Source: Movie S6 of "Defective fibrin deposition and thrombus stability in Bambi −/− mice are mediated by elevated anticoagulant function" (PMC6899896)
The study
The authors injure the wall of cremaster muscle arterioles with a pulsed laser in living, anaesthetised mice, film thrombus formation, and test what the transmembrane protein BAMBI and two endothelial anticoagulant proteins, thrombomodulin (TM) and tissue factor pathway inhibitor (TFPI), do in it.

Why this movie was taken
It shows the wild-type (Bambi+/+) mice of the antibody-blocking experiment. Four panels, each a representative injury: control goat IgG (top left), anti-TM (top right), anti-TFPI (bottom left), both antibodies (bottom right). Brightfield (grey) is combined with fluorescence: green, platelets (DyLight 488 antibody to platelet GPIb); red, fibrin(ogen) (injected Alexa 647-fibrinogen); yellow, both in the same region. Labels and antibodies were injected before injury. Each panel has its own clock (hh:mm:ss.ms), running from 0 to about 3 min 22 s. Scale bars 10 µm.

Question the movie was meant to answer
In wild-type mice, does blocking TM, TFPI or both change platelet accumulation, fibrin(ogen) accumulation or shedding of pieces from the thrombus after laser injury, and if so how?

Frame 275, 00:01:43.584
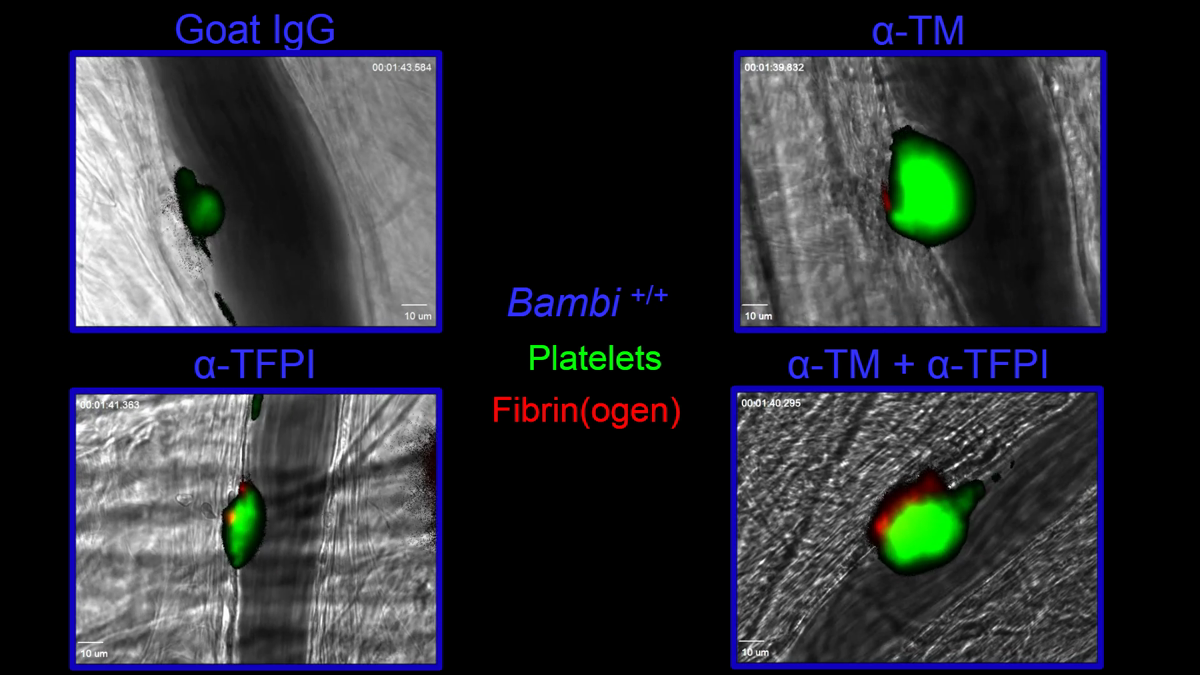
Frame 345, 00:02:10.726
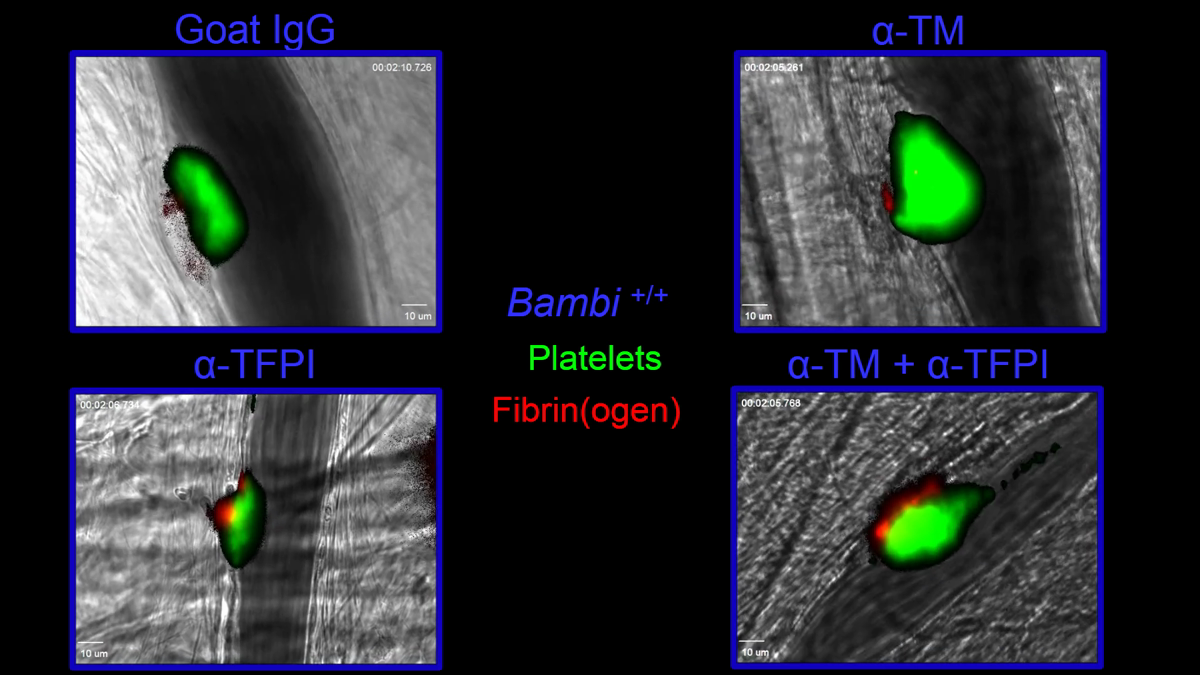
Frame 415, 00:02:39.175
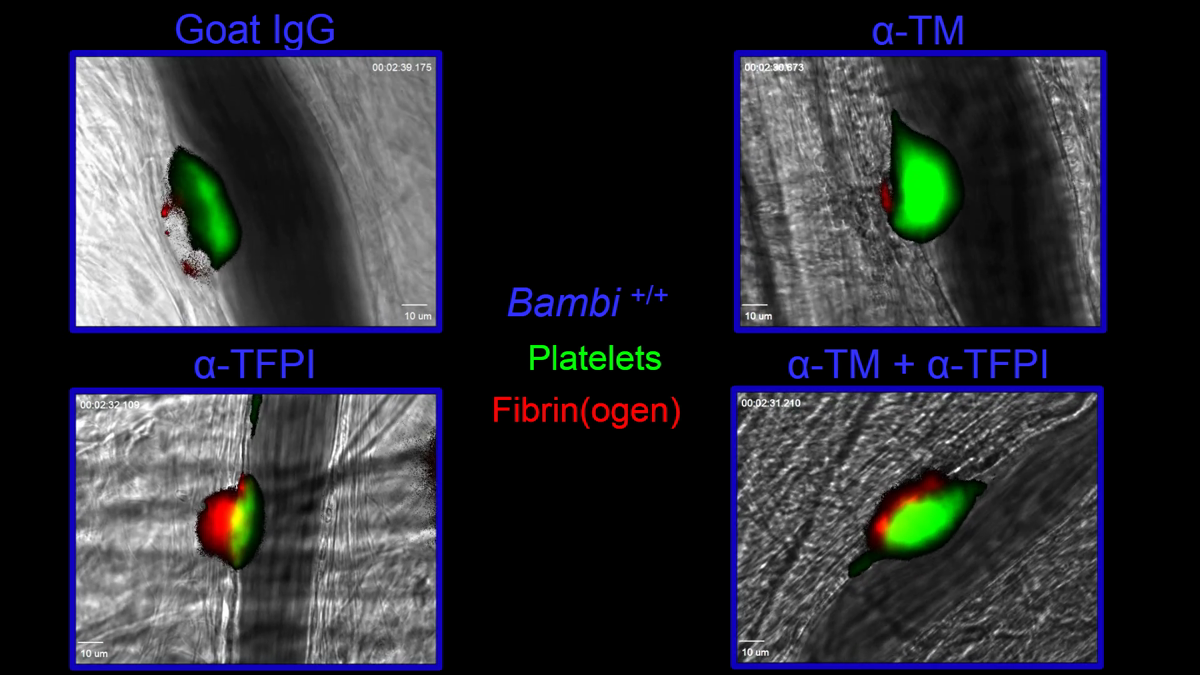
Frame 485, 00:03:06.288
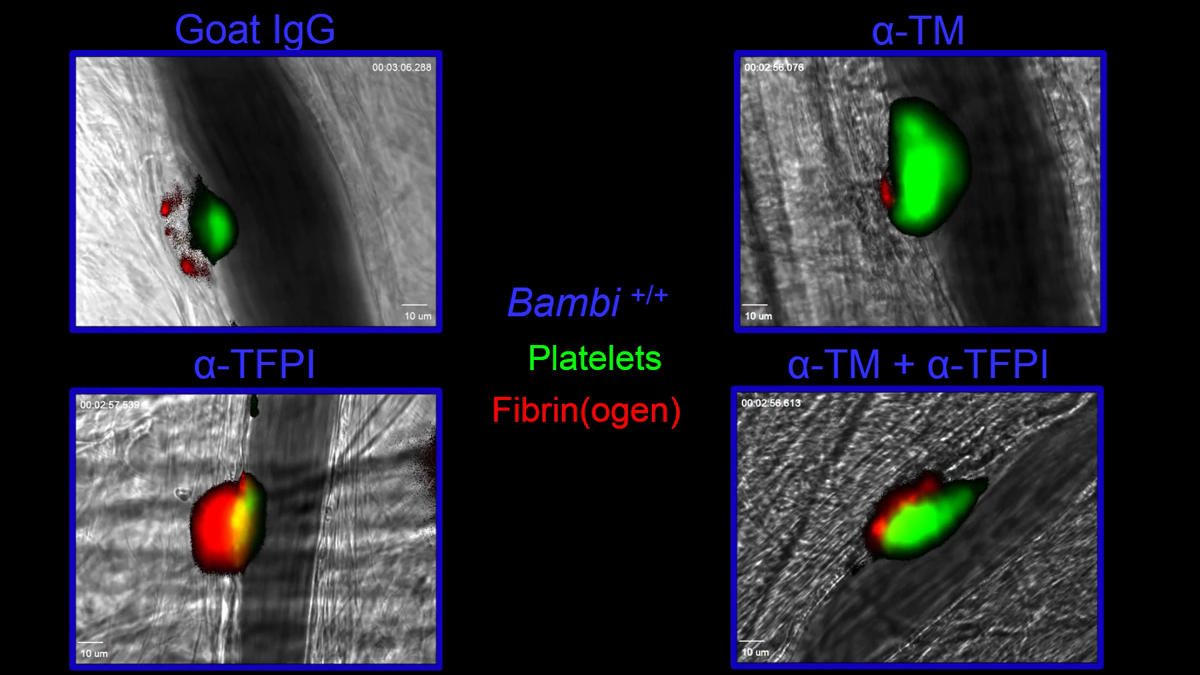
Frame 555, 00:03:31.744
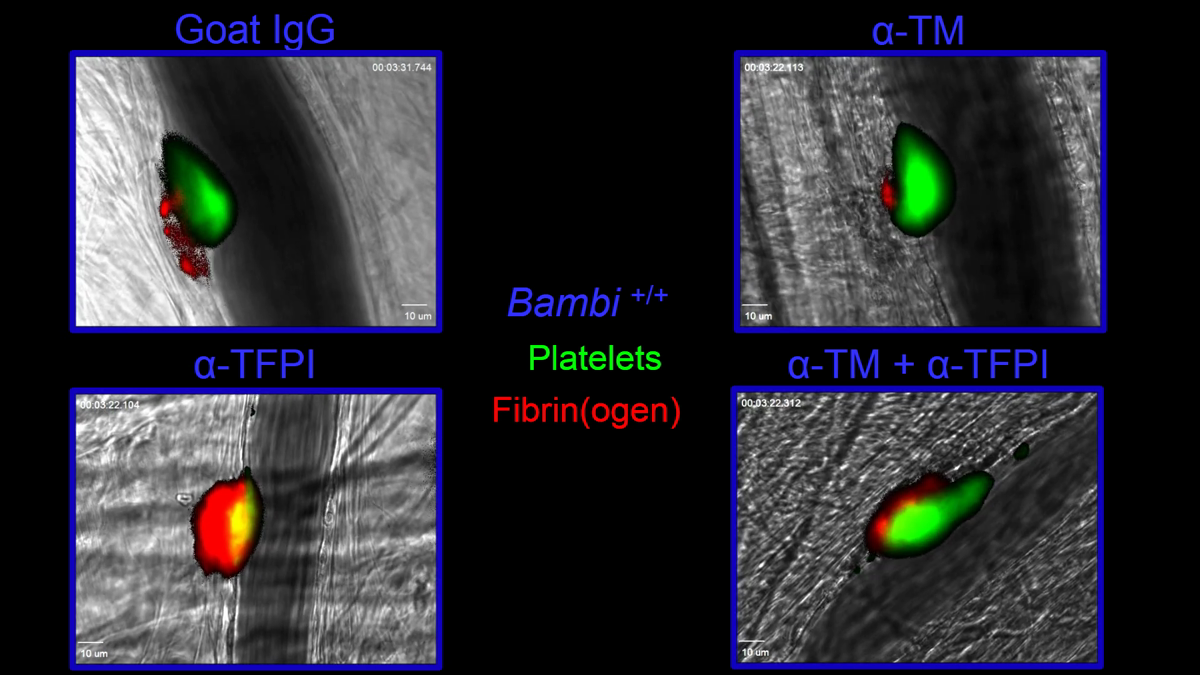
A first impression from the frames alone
With TFPI blocked alone, fibrin(ogen) expands outward into or beyond the wall while the platelet layer stays thin. Seen: from about frame 345 the fibrin(ogen) forms a dome that bulges away from the blood column. It overtakes the platelet area, and only its inner edge overlaps platelets. The luminal platelet border hardly moves. A clot driven only by platelet surfaces should grow with the platelets or into the lumen. Known: vessel-wall and perivascular cells carry tissue factor. Inference: TFPI may normally contain clotting on the abluminal side after a breach, so its loss could show mainly as haemostatic fibrin in the wall and not as a larger luminal thrombus. Passive leak of labelled fibrinogen through a deeper laser hole is an equal alternative.

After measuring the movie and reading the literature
Clot protein bulges outward through injured arteriole wall
In one filmed mouse arteriole with the natural anticoagulant TFPI blocked, the clot protein fibrin(ogen) grew as a dome into the surrounding tissue while the platelet layer facing the blood stayed thin, but one of three control arterioles with normal BAMBI and no anticoagulant blocked formed a similar dome.

The tests that would decide the cause cannot be run here: there is no inert tracer, no fibrin-specific label, no z-stack, and the hirudin experiment shows platelets only. What follows separates what is seen from what is inferred.

Seen, in one thrombus. The laser breaches the anti-TFPI arteriole, and round cells, probably escaped blood cells, lie outside the wall as platelets gather. The platelets form a thin plug that changes little (mean 1891 px, SD 142, falling 14% per 100 s). Fibrin(ogen) appears later, as a focus 4-5 um outside the lumen edge, passes the platelets in area at frame 381, and spreads until its outer edge is about 19 um out. Two independently placed wall lines put 84-88% of it on the tissue side at the end. It also spreads about 3 um inward. The first reader's description is right.

Comparison between panels speaks against a simple TFPI rule. By one post-hoc criterion, a large outer dome occurs in 2 of 2 panels with anti-TFPI alone, but in 0 of 2 with both antibodies, where TFPI is also blocked, and in 1 of 3 controls with normal BAMBI. Red lies mostly outside the wall in 7 of 8 panels with a usable wall line, whatever the treatment; in the S2 wild type it straddles the wall. Several of those lines fit poorly, injuries are unmatched, and two panels could not be fully registered.

Inferred. Signal appears tens of seconds after the breach, accelerates behind a stable plug, and then slows. That favours local clotting fed by escaped plasma over a leak alone. It is not proof, because faint early signal is hidden by the display and a late plateau also fits a filling space. The most economical reading is that the injury sets where fibrin forms and TFPI limits how much.

The paper already reports the amount: more fibrin without a significant platelet change after TFPI blockade. It pictures this thrombus in Fig. 7A and an outer fibrin mass in an untreated control in Fig. 5A. Its text, where I read it, does not mention the side of the wall. Another antibody reproduces the fibrin increase, though with more platelets too, and wall-based fibrin formation without platelets is known in this model.

What remains new is a spatial measurement of one representative injury. A special outer-wall role for TFPI is possible but weakly supported.

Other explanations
1. Passive leak of labelled fibrinogen as the main cause: about 17%. For: visible breach, tracer is fibrinogen, front stops late. Against: no displayed red near the wall until tens of seconds after breach, then acceleration behind a stable plug. The display clips weak signal, so early leak is not excluded; leak may well supply the fibrinogen that then clots.
2. TFPI specifically contains clotting on the outer side (first reader's inference): about 13%. For: 2 of 2 anti-TFPI-alone panels have large domes, one per genotype. Against: 0 of 2 double-antibody panels, where TFPI is also blocked, and 1 of 3 normal-BAMBI controls has one. Group data on side do not exist in the paper material I read.
3. Blur, drift, saturation or out-of-plane overlap: about 5%. Against: two independent wall lines agree and the saturated core lies outside. Blur may inflate the edge by a few um.

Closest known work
Nearest opened: PMC6899896 (source). Same: this thrombus pictured, and the fibrin rise without platelet change plotted. Left as new: only the measured outward position and timing in one thrombus.
PMC11809661 (passages opened; figures not seen): another TFPI-blocking antibody (14D1) in the same laser model gives profoundly more fibrin, and also significantly more platelets, unlike here. Side of wall not discussed in the passages read.
PMC10231993 (passages opened): in cremaster laser injury, phosphatidylserine exposure is on the vessel wall rather than the platelets, and fibrin forms when platelets are blocked. Same: fibrin at the wall apart from platelets. Differs: TMEM16, not TFPI; no outward dome in passages read.
PMC8913794 (passages opened): laser method; nothing on extravascular fibrin in the passages returned.
PMC8445961 (abstract only): vein puncture thrombi capped by extravascular platelets; different injury.

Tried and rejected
- Power law of the front: exponent 1.45 to 0.37 depending on start time; cannot separate leak from clotting.
- Early sub-threshold leak: R-B near the wall about 0 to frame 230, but far tissue is exactly 0.00, consistent with a clipped overlay; not informative about faint leak.
- Wall lines across panels: failed for S6 IgG and for S4 frames 200 and 400 (bad registration; the S4 frame-400 value of 41% outside is discarded because its line is visibly displaced, patch spread 19.5 px). S2 wild type was usable and came out against a universal outward position.
- My earlier statement that red sits outward in all panels used distance from the platelet centre only; narrowed after a check. In S4 Tie2-Cre the few red pixels do not pass the platelet edge at all (-4.5 and -0.9 um).
- Comparing red intensity across panels: rejected, display scaling and saturation.
- S1 and S3 not opened: their legends list no fibrin channel; Fig. 4 agrees for hirudin.

